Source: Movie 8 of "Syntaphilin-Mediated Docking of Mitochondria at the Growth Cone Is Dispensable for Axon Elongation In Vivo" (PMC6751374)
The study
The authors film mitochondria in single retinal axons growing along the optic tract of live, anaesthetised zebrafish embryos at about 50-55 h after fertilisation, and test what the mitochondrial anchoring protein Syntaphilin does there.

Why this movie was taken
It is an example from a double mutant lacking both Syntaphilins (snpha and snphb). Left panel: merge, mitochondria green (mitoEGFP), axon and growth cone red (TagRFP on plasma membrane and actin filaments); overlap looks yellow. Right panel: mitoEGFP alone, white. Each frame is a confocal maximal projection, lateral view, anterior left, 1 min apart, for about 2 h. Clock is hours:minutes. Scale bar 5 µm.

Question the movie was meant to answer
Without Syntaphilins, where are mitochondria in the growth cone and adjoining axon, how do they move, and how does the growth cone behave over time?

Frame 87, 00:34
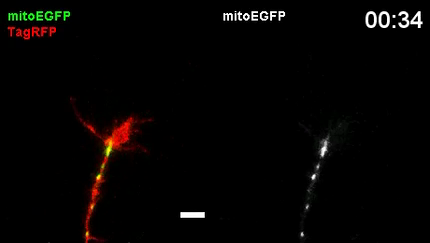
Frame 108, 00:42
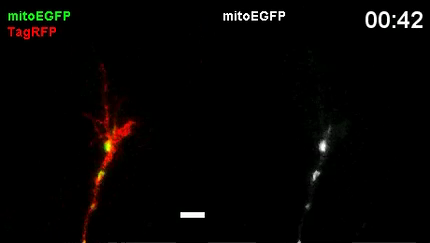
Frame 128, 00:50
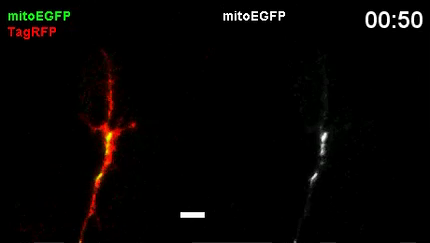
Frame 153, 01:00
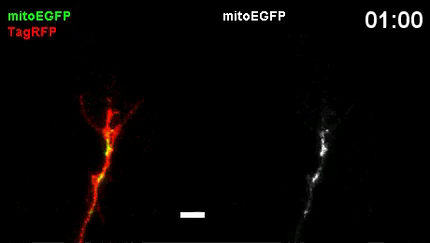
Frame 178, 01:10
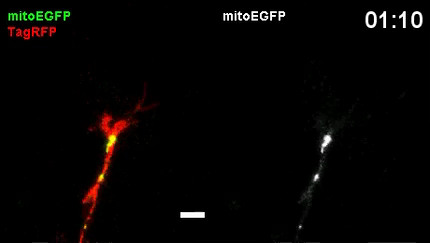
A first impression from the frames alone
One shaft site seems to hold a mitochondrion again and again for over an hour without Syntaphilin. Seen: from about 00:34 to 01:43 most sampled frames show a mitoEGFP body within roughly 1-2 µm of the same place in the shaft (for example 00:34, 00:42, 00:50, 01:00, 01:10, 01:23, 01:38, 01:43). Over that time mitochondria arrive, join, split and leave, and the growth cone moves on. The notes treat these as separate pauses. Known: Syntaphilin is the classic axonal anchor, and it is absent here. Inference: the place rather than the individual mitochondrion may be special, for example a microtubule end or gap, an actin patch at the side process, an ER contact or a bend that slows motors. A persistent Syntaphilin-independent capture site would explain minute-long pauses better than randomly balanced motors. One axon and one-minute sampling leave chance occupancy possible.

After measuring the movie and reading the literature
Mitochondria keep stopping at one axon spot
In one growing fish nerve fibre lacking the main mitochondrial anchor, one spot at a slight bend held a mitochondrion for about 80 minutes: mostly one long stay, then two short replacements at the same place.

The reader asked whether one place in the shaft of a Syntaphilin-less retinal axon keeps attracting mitochondria. A kymograph of the 120 distinct minutes shows the place clearly in this one axon. A window of about 2.5 µm is occupied in 81 of 82 minutes, 25-106, and successive stays average within 0.6 µm of one another, apart from one seven-minute excursion.

'Again and again' needs trimming. The first 50 minutes belong mostly to one body, which sheds and gains pieces and leaves at about minute 75-78. A second body then comes from the proximal side and stops there until about 87. A third comes back from the distal side and stays from 91 to 106. That is one long stay and two re-occupations, with identities across fusions judged by eye. From about minute 109 nothing settles there.

Is it chance? Shifting whole tracks along the shaft rarely gives such a peak (p=0.0005), but the long resident drives that. In the late period alone, with the location free, nothing is unusual (p=0.39). Fixing the site from the early period and testing the late one gives 0.72-0.75 occupancy against 0.26, p=0.003-0.008. That rests on two visits, was written after the late frames had been seen, and treats tracks as independent. It is suggestive only.

What is there? The axon bends here in every period, including when the site is nearly empty, but the bend stands out only from the segment just proximal; the distal segment can be equally oblique. A filopodium leaves at this level early and a protrusion later. The site does not follow the growth-cone cluster when that advances. Red brightness is not independent evidence, since it rises with green. Actin, microtubule ends, ER contact or bending cannot be told apart; the cause is untested.

It does not demonstrably repeat: 0 of 2 measurable other movies reach significance. The second double mutant has a long-held place, mostly one resident (p=0.09); the wild-type stretch shows a wandering body (p=0.34). Nothing here says that loss of Syntaphilin matters.

The passages and figures of the source paper that I looked at report direction and time stationary, not pause positions. It already concludes that other docking factors exist. Preferred pause sites, some without a resident mitochondrion, are described in zebrafish sensory axons (PMC6579510). This is one more example of a known kind. The next test is many mutant and sibling axons at a few seconds per frame with actin and EB3 markers, asking whether newcomers stop at bends or old filopodium bases more than elsewhere.

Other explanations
1. One long-pausing mitochondrion plus chance stops (about 40%). For: about 50 of 80 min is body A; free-location late test p=0.39 to 0.76. Against: fixed-site test, p=0.003-0.008, resting on two visits.
2. Fusion hub: the resident holds passers-by (likely part of visit A; overlaps with 1). For: joins and splits at the site. Against as full account: B and C settle after the previous occupant left.
3. Fixed spacing behind the growth cone (about 5%). Against: site does not follow the advancing cluster.
4. Registration or display artefact (3-5%). The paper says projections were aligned with StackReg (Methods passage), so 'fixed' means fixed in the aligned scene; mitochondria nevertheless move past the site, and the bend is fixed in the same frame. In the first 20 min the whole shaft pattern shifts distally in both channels, so the place is only steady from about min 25.
5. TagRFP brightness as an independent landmark: rejected. Red and green correlate along the shaft (r=0.52), red is 85 where green is bright and 41 where dark, and the empty node is only 1.13 times its distal flank.

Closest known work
PMC6579510 (opened, passages) is nearest: zebrafish sensory axons in vivo, several mitochondria tracked over the same segment; pauses cluster at foci, many at stationary mitochondria, others on free segments, attributed to cytoskeleton, calcium or substrate. Same: preferred pause sites. What is left as new: one example in a growing retinal axon behind its growth cone, in a Syntaphilin double mutant, followed for 80 min, at a bend.
PMC6751374 (opened): residual stationary mitochondria in the double mutants; no positions.
PMC4705540 (opened): stationary axonal mitochondria fuse and split with passing ones in Drosophila; matches visit A, not re-occupation after departure.
PMC5563073 (abstract only): RNA granules dock at sites of branch emergence in retinal axons; a lead only.
PMC7873188 (abstract only): synaptic vesicle precursors pause at microtubule ends; a lead only.

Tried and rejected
TagRFP brightness as landmark: red tracks green. Frame-by-frame bend position as steepest slope: jumps between y=165 and 184, so only epoch averages of angle are used. Late-period tests with free location: nothing (p=0.39, 0.76, 0.61). Repeat in the second mutant: p=0.09, 0.49, 0.22; WT: p=0.34, 0.49, 0.52. Single threshold occupancy in a wide window saturates. Track-shift tests ignore any real density gradient along the shaft and dependence between neighbouring tracks, so their p values are optimistic.

